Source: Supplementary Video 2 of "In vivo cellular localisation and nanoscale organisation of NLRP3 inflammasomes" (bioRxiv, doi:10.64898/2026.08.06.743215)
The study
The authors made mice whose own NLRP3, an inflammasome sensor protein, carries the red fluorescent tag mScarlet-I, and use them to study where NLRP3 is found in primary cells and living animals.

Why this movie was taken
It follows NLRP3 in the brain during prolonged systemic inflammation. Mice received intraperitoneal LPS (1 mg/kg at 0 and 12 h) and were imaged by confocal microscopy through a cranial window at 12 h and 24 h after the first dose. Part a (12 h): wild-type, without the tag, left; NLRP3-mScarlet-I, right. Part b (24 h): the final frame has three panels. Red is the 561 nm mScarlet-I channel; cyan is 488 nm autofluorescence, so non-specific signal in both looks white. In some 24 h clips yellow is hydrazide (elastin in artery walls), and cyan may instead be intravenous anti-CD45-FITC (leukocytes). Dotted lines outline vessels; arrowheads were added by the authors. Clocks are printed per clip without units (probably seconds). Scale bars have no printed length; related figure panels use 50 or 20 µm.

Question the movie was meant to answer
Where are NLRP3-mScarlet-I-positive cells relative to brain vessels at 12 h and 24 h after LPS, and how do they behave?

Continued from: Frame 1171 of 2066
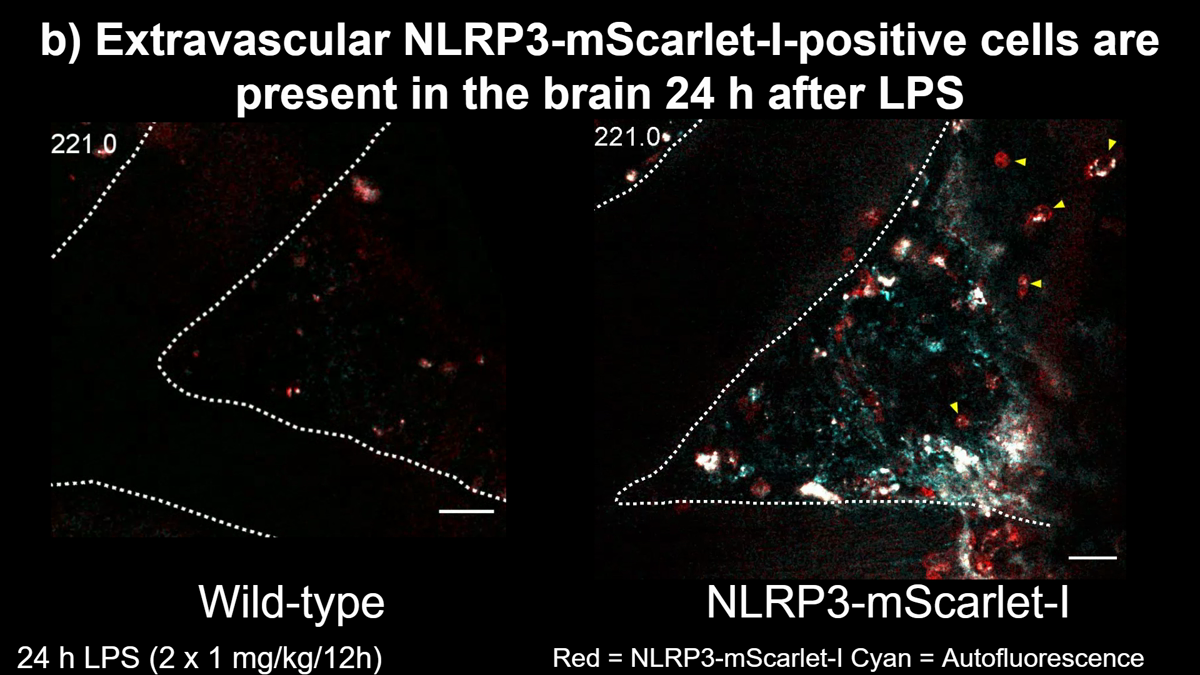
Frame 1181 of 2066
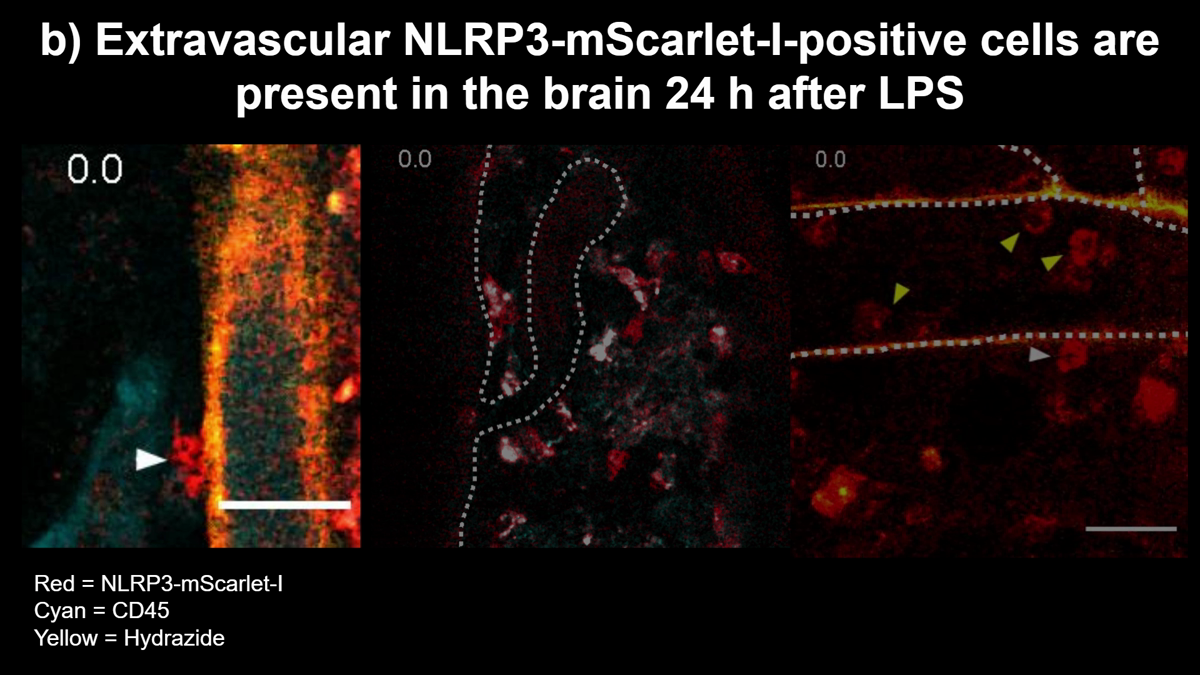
At 24 h, NLRP3-mScarlet-I-positive cells sit on both sides of vessel walls, and hydrazide now marks one boundary directly. In the first of three new fields, an irregular tagged cell presses against the outer face of an elastin-rich artery wall. It shows no obvious CD45 signal. Intravenous antibody reaches mainly blood-exposed cells, so this fits an extravascular position, but it cannot separate a resident perivascular macrophage from a leukocyte that left the blood before labelling. The diffuse CD45-channel haze in the lumen is probably circulating antibody.

In the second field, tagged cells, many also bright in the other channel, lie in the tissue around a side branch, some elongated along it. In the third, three marked ringed cells lie inside a vessel with hydrazide along its walls, so probably an artery, while another marked cell of similar size sits just outside. That resemblance would suit recruitment, but each clip starts at 0.0, so no crossing or movement has been seen.

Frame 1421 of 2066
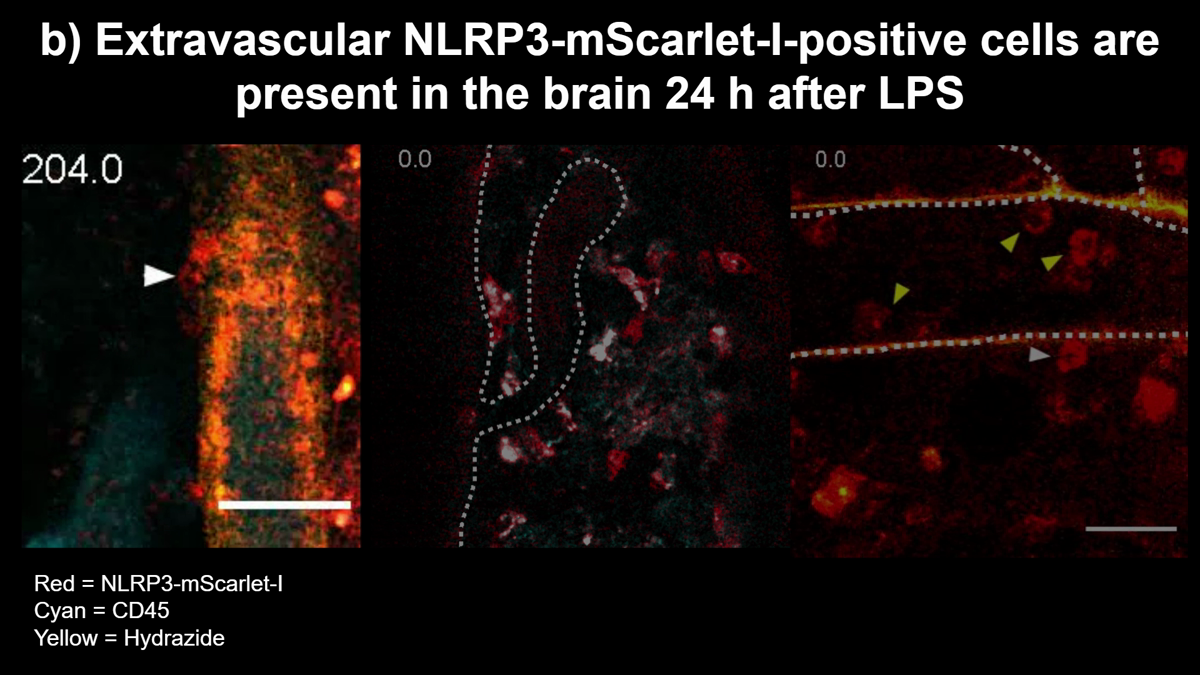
An extravascular NLRP3-mScarlet-I-positive cell is crawling along the outer face of the artery, covering more than two of its own lengths by 204.0, while tissue landmarks stay almost fixed. It moves in stops and starts. It advances until about 76, pauses at 85–102, then pushes a front forward until at 136.0 it has two bright ends joined by a faint middle. Its signal is gathered at the front by 153, and after another pause it moves on from about 178. That sequence fits amoeboid crawling, with actin probably extending the front and myosin pulling up the rear. It follows the wall throughout, perhaps guided by perivascular matrix.

If the clock is in seconds and the bar is 20 µm, it averages about 9 µm/min, typical of leukocytes in other inflamed tissues. In mice given comparable intraperitoneal LPS, neutrophils enter the brain and crawl along vessels from outside (PMC7753044). This favours a recruited leukocyte, without proving lineage or entry point. At 17.0 two cells outlined by CD45, with no clear tag signal, appear in a neighbouring antibody-filled vessel and are gone at 25.5. Intravenous antibody therefore labels blood leukocytes here, so its absence from the crawler supports an extravascular position. At 204.0 the crawler overlaps the elastin edge, probably through sliding over the curved wall; this is not evidence of crossing. Another tagged body appears at the lower outer wall by 144.5.

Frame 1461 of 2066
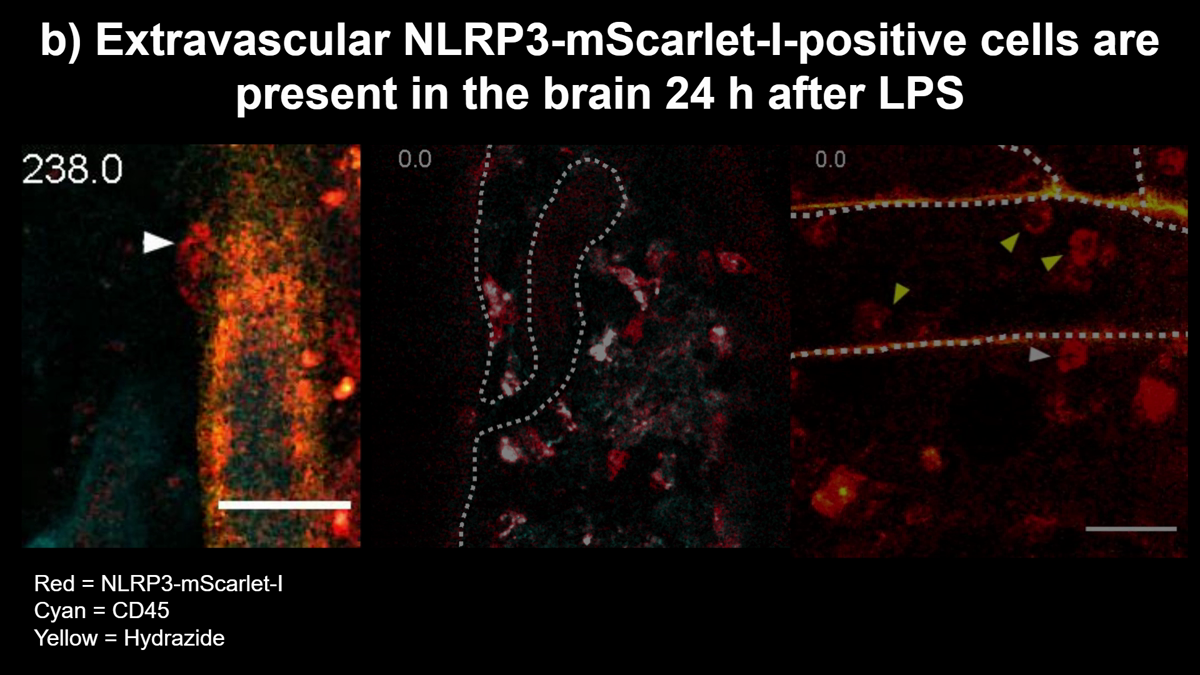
The extravascular NLRP3-mScarlet-I-positive cell has nearly stopped travelling and is instead reshaping against the artery's outer face. Its front advances only a few micrometres in 34 clock units, if the bar is 20 µm, well below its earlier average. NLRP3 signal is concentrated at the front from 212.5 to 221.0 with a faint rear behind it. By 238.0 the cell shows an elongated outline around a dim centre, bulging away from the elastin edge. This fits a pause in amoeboid crawling, with NLRP3-rich cytoplasm spread around a nucleus, although a tilt or focus shift could also reveal the rear. The bright front alone is not evidence of inflammasome assembly.

The cell remains outside the elastin-rich wall and shows no clear CD45 signal, so its earlier overlap was probably optical rather than entry into the artery. The second body at the lower outer wall is gone by 212.5, through movement or loss of focus. The other two clips remain paused.

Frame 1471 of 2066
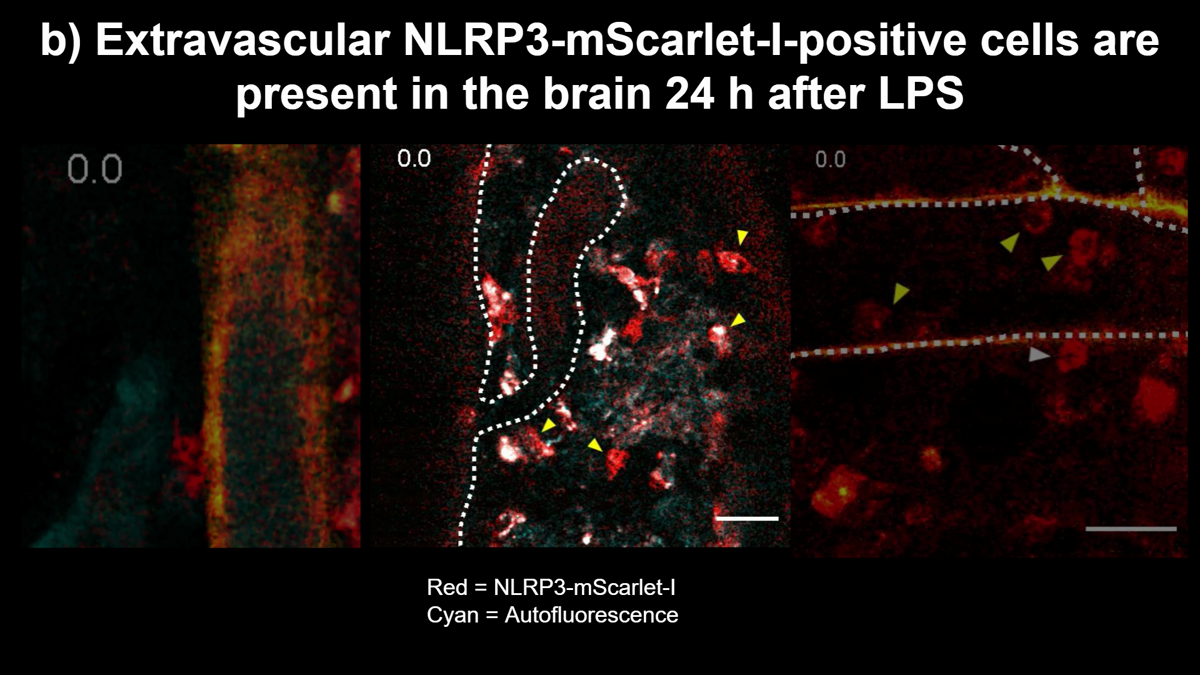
At 24 h in the second field, NLRP3-mScarlet-I-positive cells populate the tissue around a vessel and its side branch, and four are now marked, all outside the outlined walls. The second channel here is autofluorescence, not CD45, so cells bright in both channels cannot be read as antibody-labelled leukocytes.

Two marked cells, one deep in the tissue below the branch and an elongated one farthest from it, are mostly tag-positive, so NLRP3 probably dominates their signal. The marked cell near the branch's base touches a body bright in both channels, and the fourth is itself mixed. Those bodies, like the irregular ones in the angle between vessel and branch, could be resident macrophages with autofluorescent lysosomes, but there is no lineage marker or wild-type comparison here. A faint tagged body at the branch mouth may be a luminal leukocyte.

This clip is still at 0.0, so motility is untested. The artery clip has reset to its start; its crawling cell has not moved back.

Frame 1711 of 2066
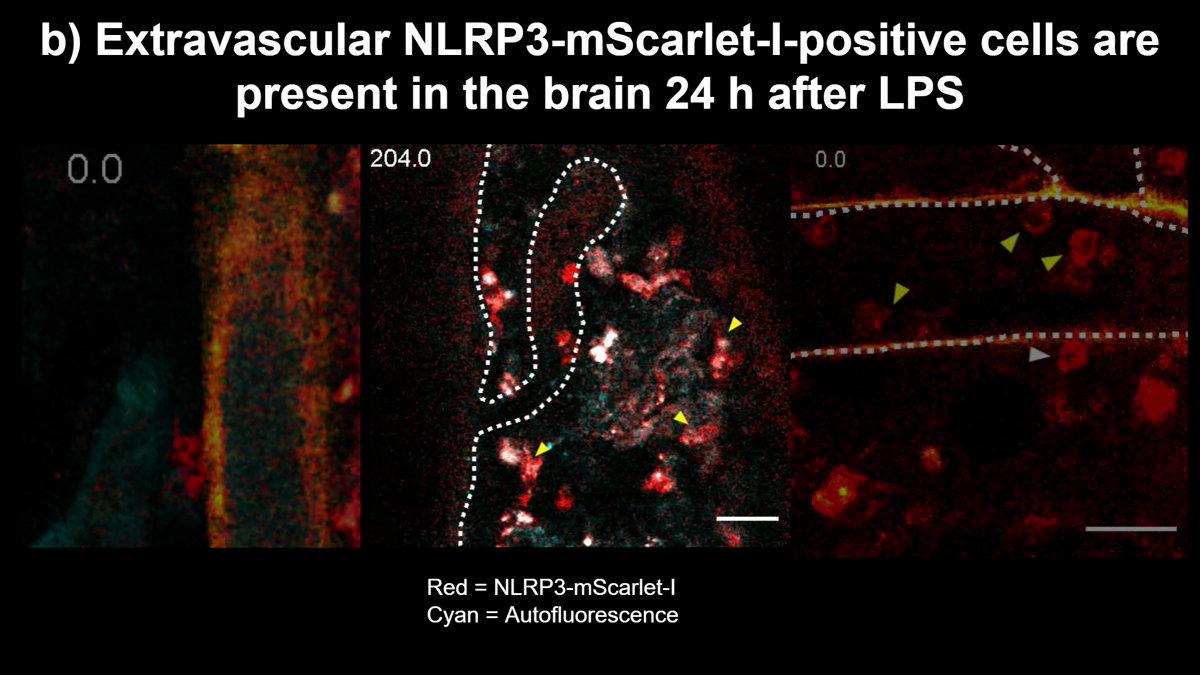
Extravascular NLRP3-mScarlet-I-positive cells now show different behaviours. The marked cell deep in the tissue reshapes at first, then crawls away from the vessels into an autofluorescent fibrous meshwork, covering about three of its own lengths by 204.0. If the bar is 20 µm and the clock in seconds, that averages about 8 µm/min, like the artery-side crawler, so a recruited leukocyte is favoured here too. The cell farthest from the branch, a dim-centred ring, drifts toward nearby cells and is no longer distinct after 102.0; it may have joined them or left focus.

The cell at the branch's base lengthens away from its doubly bright neighbour, which stays put, so these are probably separate cells. The mixed marked cell only changes outline; such stationary cells could be resident macrophages.

Capture apparently continues inside the branch: one tagged cell holds beside the outer wall from 102.0, another is seen there at 136.0 and 204.0, and one near the tip appears only at 136.0. None visibly crosses.

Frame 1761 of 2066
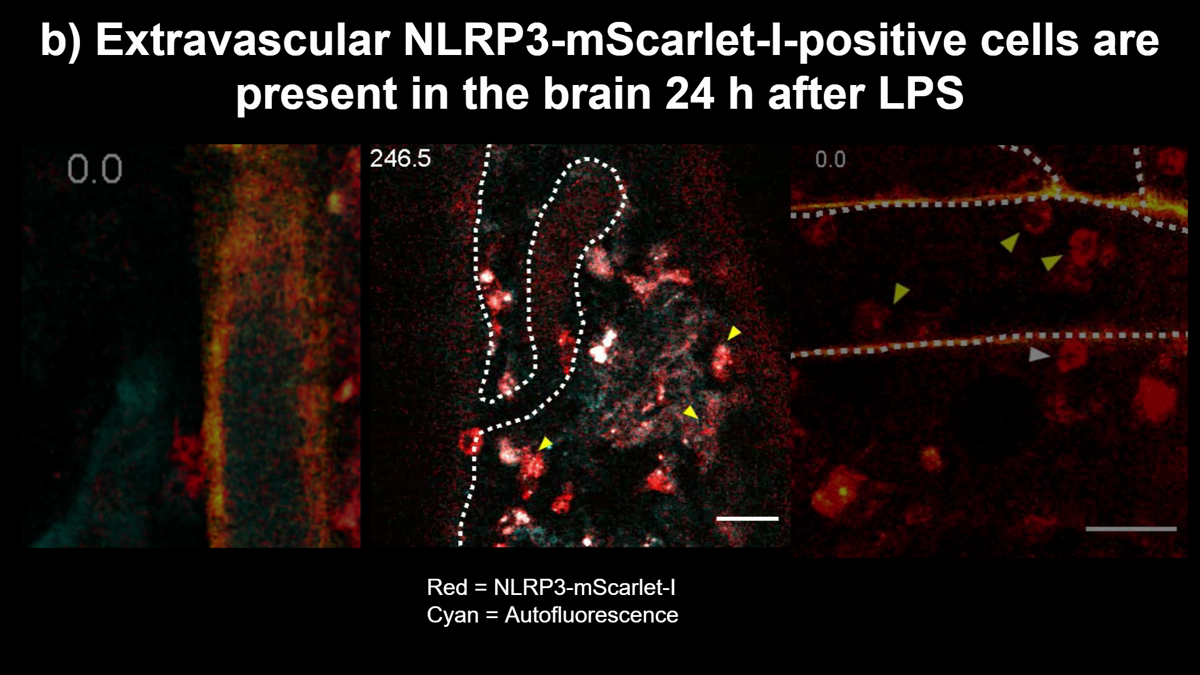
The extravascular crawler slows and fades while blood vessels keep catching new NLRP3-mScarlet-I-positive cells. The deep marked cell rounds up at 212.5, edges about half its length farther along the fibrous meshwork, then becomes diffuse and faint by 246.5. It has probably slid deeper among the fibres or spread thin; loss of NLRP3 within tens of seconds is less likely. The marked cell near the branch's base pulls in its long extension and ends compact in place, as when myosin contraction retracts a protrusion. The third marked cell barely moves.

In the branch, the upper wall cell is gone by 212.5, when another appears at the tip; that one is largely gone by 221.0. The lower wall cell persists, fitting firm arrest. At 246.5 a ringed tagged cell appears at the branch-mouth corner, mostly on the luminal side but overlapping the outline. Because it was absent at 238.0, it is more likely a fresh capture from blood than a cell caught mid-crossing, though one image cannot settle that.

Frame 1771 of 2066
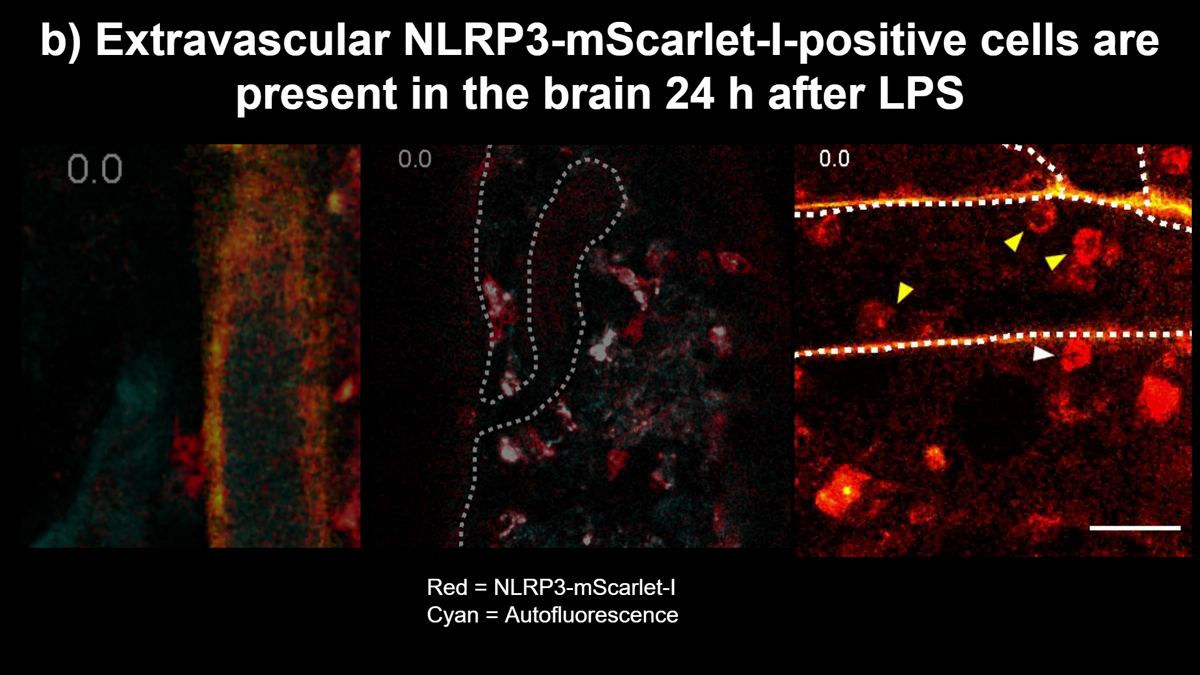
In the third 24 h field, the NLRP3-mScarlet-I-positive cells inside and outside the vessel look alike, as expected if some of the tissue cells came from blood. No biological change has occurred: the clip has been brightened for playback but is still at 0.0, so stronger signal does not mean more NLRP3.

Three marked cells lie within the outline: a ring against the wall near a side branch, a ring about a cell width farther in, and a dimmer cell near the opposite wall with one bright spot inside it. That spot could be clustered NLRP3 or an autofluorescent granule, since this clip has no autofluorescence channel. Free cells in fast flow should smear, so these intact outlines suggest slow or held cells; the inner one may be attached above or below the image plane. If hydrazide does mark this as an artery, the capture is notable: in other tissues arterioles support little leukocyte adhesion (PMC5438556), and after brain ischaemia pial arterioles showed none that was significant (PMC8818753).

The marked outside cell abuts the wall, and a dark slit across it could be part of its nucleus. Larger, filled or irregular tissue cells might instead be resident macrophages. Crossing remains unseen.

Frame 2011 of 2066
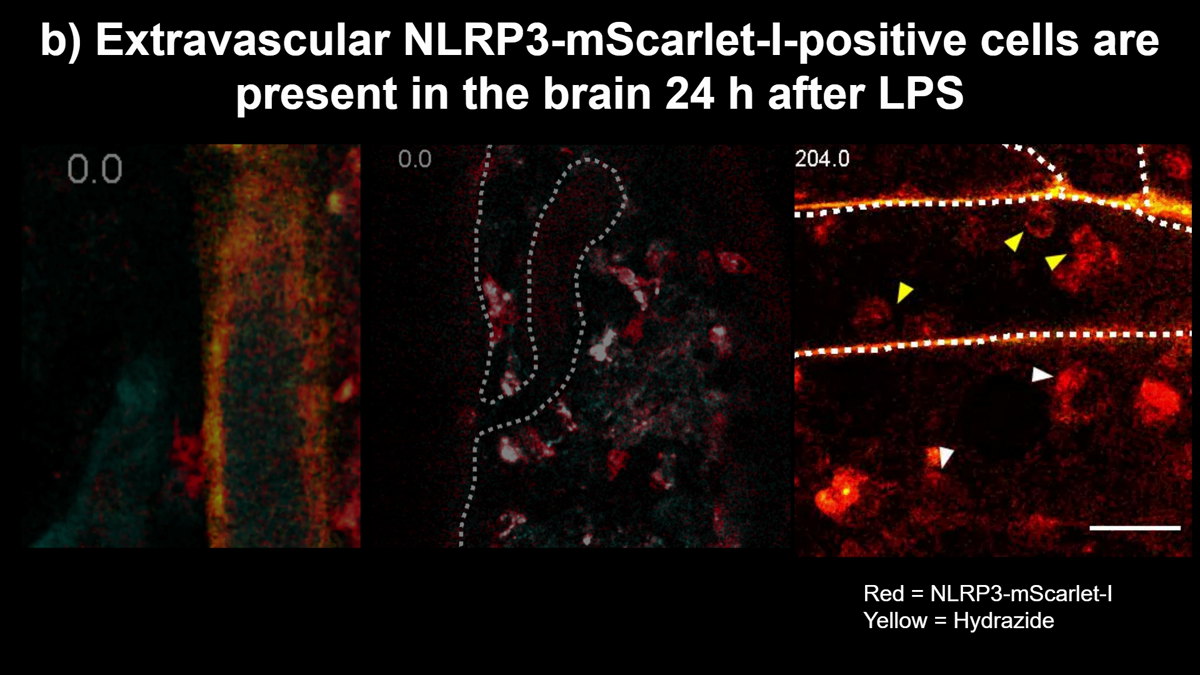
On the tissue side of the probable artery, NLRP3-mScarlet-I-positive cells crawl, while those inside stay held. The marked outside cell flattens against the wall at 34.0, slips most of a cell width along it by 102.0 and rounds up. It nearly fades at 170.0. By 204.0 an elongated tagged body is marked about a cell width farther from the wall, touching a faint irregular body. This fits actin-driven crawling from wall into tissue, though the fading leaves its identity uncertain.

A second marked tissue cell, emerging beside a larger body from about 42.5, reshapes and then moves faster, reaching a small stationary bright body by 204.0. If the bar is 20 µm and the clock in seconds, it averages roughly 7 µm/min, like the earlier crawlers, so a recruited leukocyte is again favoured. The larger bright cells stay put, as resident macrophages might.

The three luminal cells keep their places for 204 units, supporting arrest; the innermost becomes lumpy, perhaps with a neighbour attached. The dimmest keeps its single bright spot through most of the clip, and an unmarked cell held beside it has one too. Stable spots could be NLRP3 clusters, but granules would look the same without an autofluorescence channel or an ASC marker. None crosses the wall, so the route into tissue remains inferred.

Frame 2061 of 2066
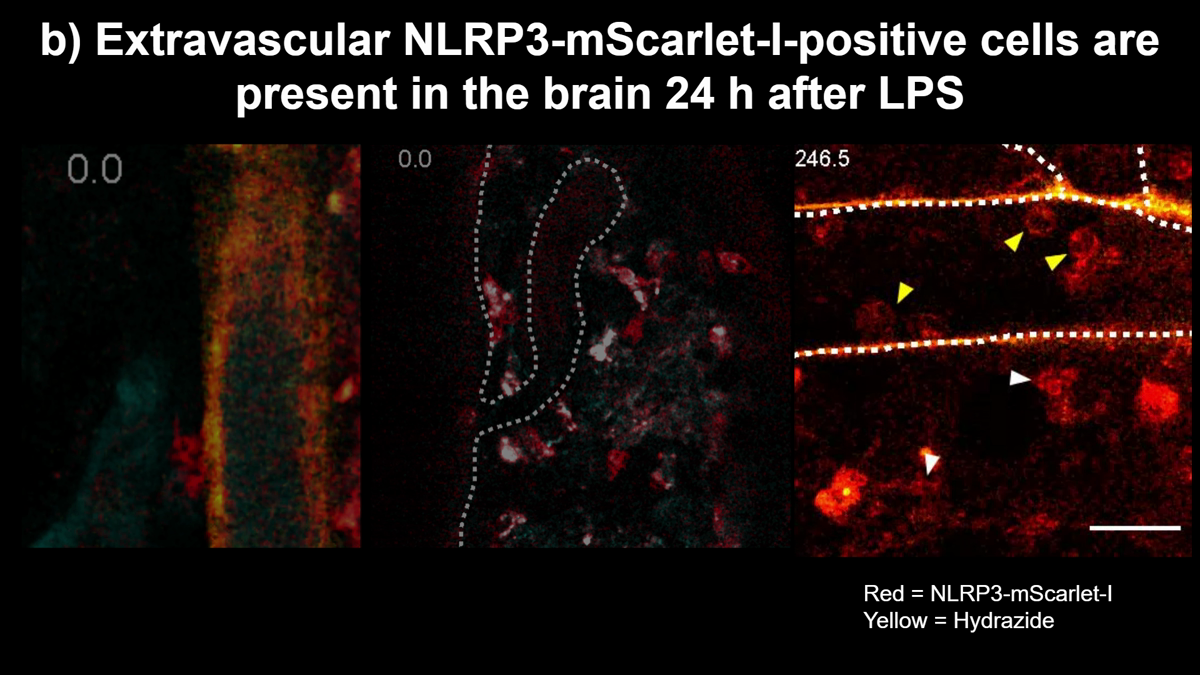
The luminal NLRP3-mScarlet-I-positive cells remain held while the two marked tissue cells stop travelling far and mainly reshape. All three marked cells inside the vessel keep their places to 246.5, strengthening the case for firm arrest. The innermost now shows a distinct ring with a fainter mass beside it, which fits an attached neighbour or a trailing cell body.

Outside, the marked cell nearer the wall gathers into a compact bright body by 221.0, opens into a dim-centred ring at 238.0, then becomes irregular and dimmer, still touching its faint neighbour. The other marked cell edges just past the small bright body and ends faint and diffuse. Pauses in amoeboid crawling would explain both, though focus changes could contribute to the dimming.

Across the movie, tagged cells are held inside vessels at 12 and 24 h, and motile tagged cells occupy tissue at 24 h. Recruitment from blood is the likely link, but no cell was seen crossing, and lineage and inflammasome activation remain untested.

